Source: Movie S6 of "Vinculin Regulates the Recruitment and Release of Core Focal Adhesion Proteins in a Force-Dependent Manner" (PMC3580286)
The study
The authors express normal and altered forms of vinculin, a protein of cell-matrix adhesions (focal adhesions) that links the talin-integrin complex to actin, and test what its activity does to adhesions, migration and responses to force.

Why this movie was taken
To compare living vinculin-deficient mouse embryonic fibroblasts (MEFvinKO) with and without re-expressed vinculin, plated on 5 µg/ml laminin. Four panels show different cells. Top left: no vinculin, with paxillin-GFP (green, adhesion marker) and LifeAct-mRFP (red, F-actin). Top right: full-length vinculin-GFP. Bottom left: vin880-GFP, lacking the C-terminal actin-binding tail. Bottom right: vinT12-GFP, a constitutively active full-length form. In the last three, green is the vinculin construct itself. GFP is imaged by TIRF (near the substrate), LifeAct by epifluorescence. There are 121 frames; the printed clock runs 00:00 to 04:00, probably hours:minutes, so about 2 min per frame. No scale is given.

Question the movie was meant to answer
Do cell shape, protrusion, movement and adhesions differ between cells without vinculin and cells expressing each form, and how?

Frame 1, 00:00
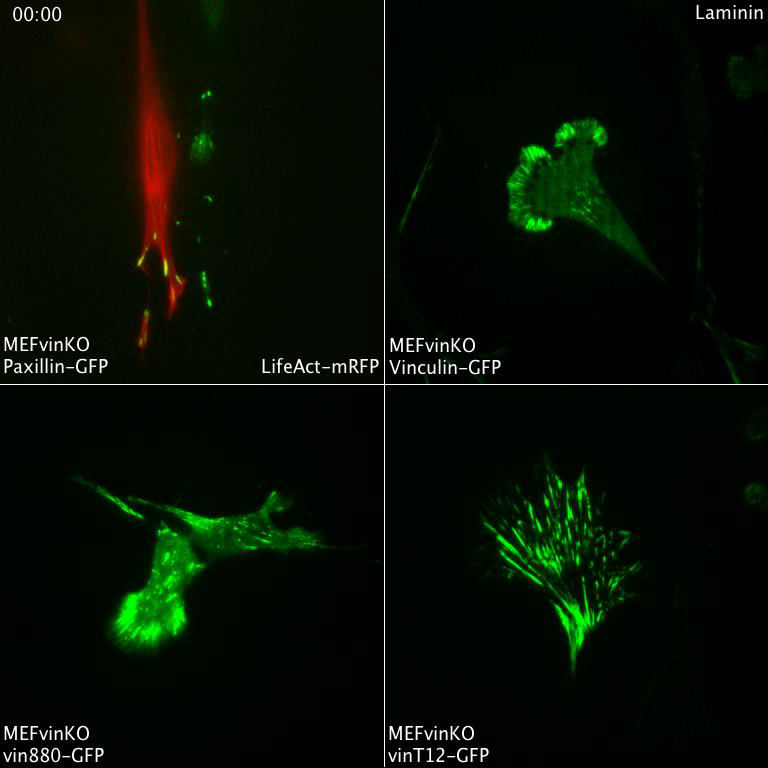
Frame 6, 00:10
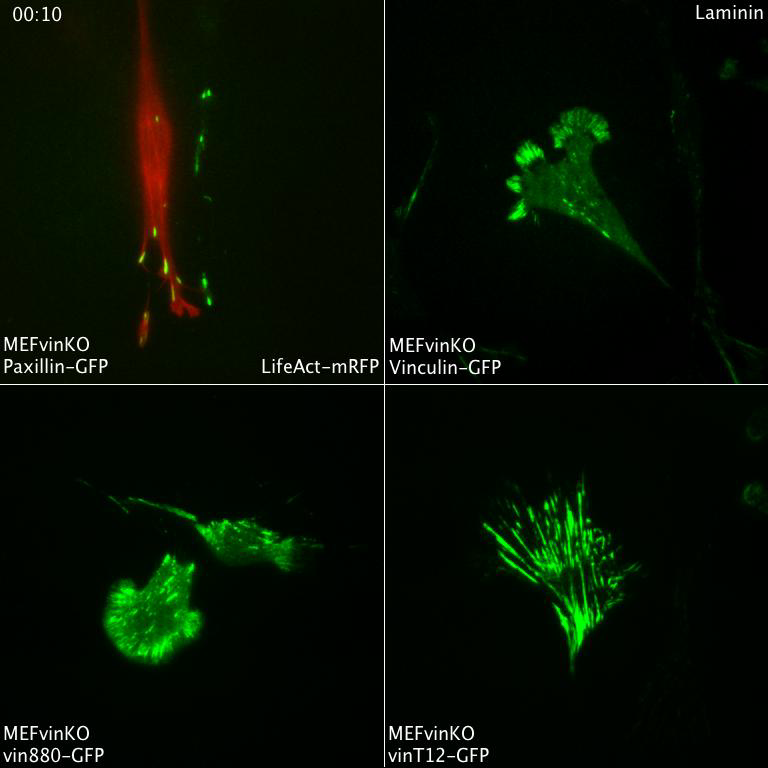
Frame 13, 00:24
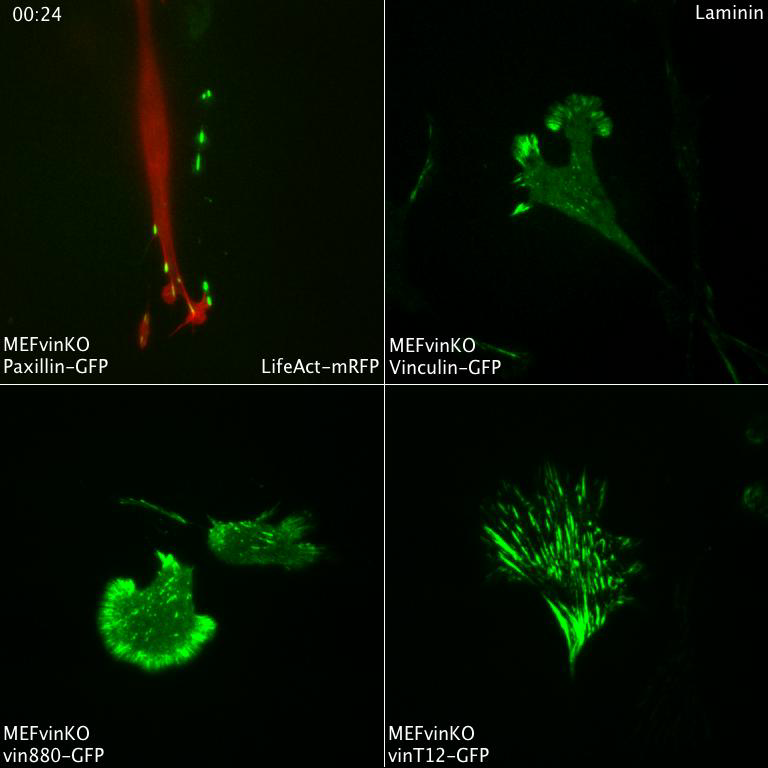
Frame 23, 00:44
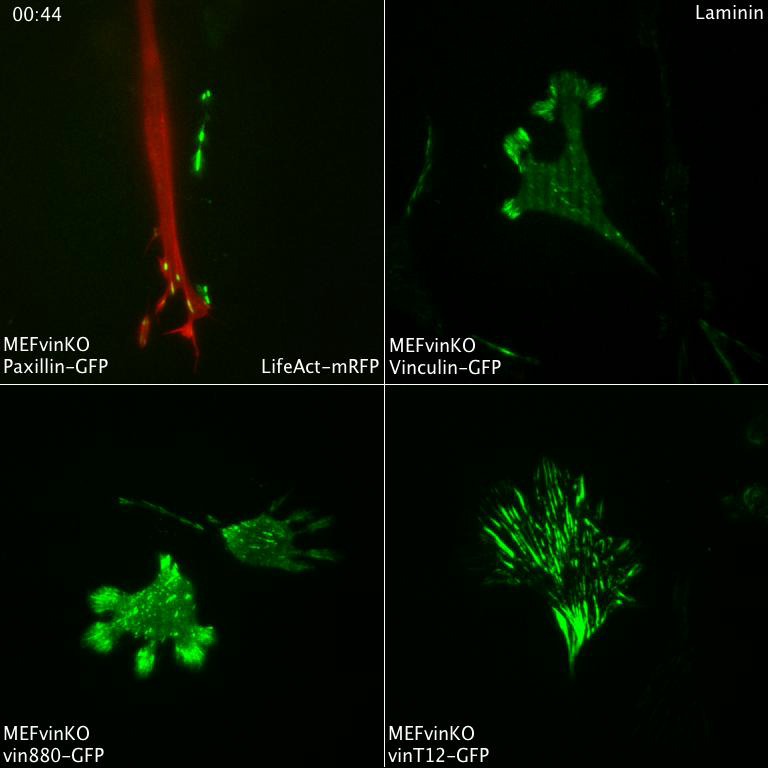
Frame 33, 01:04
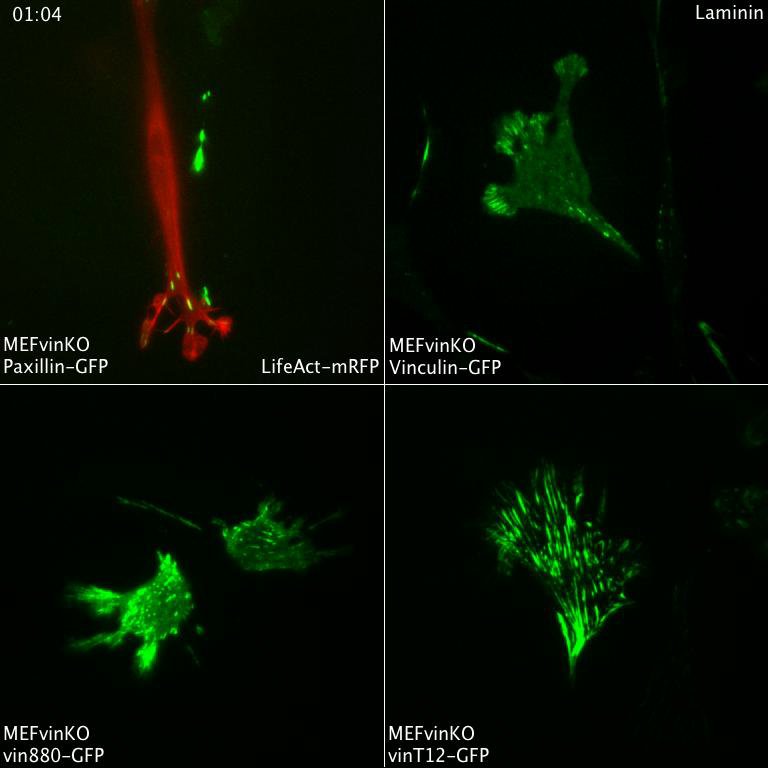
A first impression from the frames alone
A stranded remnant is recaptured and becomes the cell's sole front anchor an hour later. Seen: at 00:20-00:34 the remnant holds F-actin and paxillin with little or no visible link to the cell. A branch rejoins it around 00:40-00:44. At 01:48, after every other branch has withdrawn or recoiled, the one surviving process ends at about the same site, and the body advances to it by 02:20. The notes record the rejoining but not that this site became the decisive anchor. Inference: an old anchor may bias which branch wins, because it is already load-bearing or a membrane tether guided actin back to it. A faint thread in the earliest frames favours a tether. Alternative: coincidence of position.

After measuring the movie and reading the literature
Left-behind cell fragment is reclaimed as front anchor
In one fibroblast without vinculin, a small actin-containing piece that looked nearly cut off stayed stuck down, was re-joined by a new branch, and about an hour later was for a few minutes the cell's only visible foothold at its front, towards which the cell body then returned.

This is one event in one cell, and the test of its cause cannot be run on this movie. No membrane marker, force measurement or second untreated cell without vinculin is available; the two other movies opened do not test it.

What is seen is clear. The cell starts with a small actin-containing piece stranded beyond its front, carrying two paxillin spots. The upper spot is one unbroken track from frame 1 to 75; the lower spot's track broke once and is bridged by the kymograph. The anchor at 01:48 is therefore the old site. The piece is separate until 00:54, apart from weak touches from 00:28, and is joined from 00:56. The other branches then let go, the last between frames 54 and 55. For about three frames the reclaimed piece is the only visible front link. The body, which had recoiled about 100 pixels, is back close to it by 02:00-02:04, earlier than the reader stated. Of four adhesion sites this cell abandoned, only this one was reclaimed.

The proposed causes are weaker. A faint actin ridge leaves the docking end of the piece in the first 14 frames, so a thin tether is likely, but across the whole gap it is near background. A faint thread at another site led to no recapture. Age alone does not explain the outcome: two other long-lived adhesions were lost. The geometry of this branch, nearest the cell axis, remains a fair rival.

Paxillin gives a suggestive but mixed picture. While isolated, the piece keeps its actin label and loses about a third of its paxillin, with large frame noise. Paxillin did not rise immediately on joining; it rose from about frame 40 onward. As rival branches failed, the lower spot more than doubled, then fell when new protrusions formed. Load passing to the survivor would explain this. Yet only two of four rival sites brightened before they were lost, and at frames 39-44 rival sites were as bright or brighter, so the survivor was not marked out early.

The source paper does not report the event and describes these cells as having high adhesion turnover; Figure 5, the mmc6 image and Figure S5 show melanoma cells. The nearest paper opened shows daughter cells respreading along retraction fibres. What remains new is a migrating cell without vinculin reclaiming an actin-filled remnant that briefly becomes its front anchor. It is a sound single-cell observation with an open cause.

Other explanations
(a) Chance meeting of a searching branch with a severed fragment, then fusion. For: many protrusions in this sector; the first contact (f15-16) is a lamella and filopodium passing the remnant's top; whole-gap tether signal is near background. Against: a ridge at the remnant's upper end from frame 1. About 20%. (b) Branch only lies over the remnant without joining. For: red is epifluorescence and there is no membrane marker. Against: the same spots brighten, the upper shifts toward the cell (323 to 315), and the process stays taut after the body recoils. About 5-10% after f50. (c) Geometry: this branch lay closest to the long axis of the cell. Not excluded; about 35% as a main reason it won. (d) Adhesion size or strength at the moment of release, not history. Possible; ranking at f49 fits, ranking at f39-44 does not. (e) Paxillin supply through the new bridge instead of load. Possible; the delay after f29 argues against an immediate supply effect but equally against immediate loading. (f) Bleaching, focus or scaling. Steady LifeAct and panel green argue against it, but the movie is contrast-scaled and lossy; about 10% for the fall during isolation. (g) Drift: StackReg correction is described in the same Methods section for high-magnification recordings and abandoned spots stay put; unlikely.

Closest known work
Nearest opened: PMC7614879 (passages): daughter cells respread along retraction fibres to re-occupy the mother's footprint, and fibres can be severed. Same: thin fibres to old adhesion sites used for return. Left as new: a migrating, non-mitotic vinculin-null cell, an actin-filled remnant, and its later role as brief sole front anchor. PMC4167701 (passages): filopodial shaft adhesions mature as lamellipodia cycle over them. Same: outlying adhesion taken over and strengthened. Differs: adhesions not separated from the cell. PMC12757058 (passages): arms with slip-bond adhesions compete for direction. Same: winner among arms. Differs: patterned network, no old anchor. PMC7407199 (passages): nothing relevant found. PMC9016114 (not opened; title and opening): tension-dependent paxillin binding. PMC3580286 (source): tension and adhesion stability, not this event. Searches for rejoining of fragments gave nothing relevant; weak evidence of absence.

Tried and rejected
Age as deciding factor: not sufficient; two other long-lived adhesions were lost. Tether as sufficient for recapture: a faint thread near the middle site at f57-62 led to no recapture (by eye). LifeAct at other abandoned sites: about 800-900, not separable from noise, so they are imperfect controls for an actin-filled remnant. Paxillin rank as an early predictor: fails at f39-44. Immediate paxillin rise on joining: not seen. The first draft's -45% compared two single frames; block means give -35%. Background percentiles in a check were contaminated by the printed label; blank points in a check replaced them. The drift check on the neighbouring cell's adhesion was useless because it slides. vin880 panel: a process touches an old trail near f57 and stranded pieces fade at f71-79 and f110-116, but with no actin channel real detachment cannot be shown. Not run: cross-cell statistics, physical units, a same-cell paxillin control over f1-28.

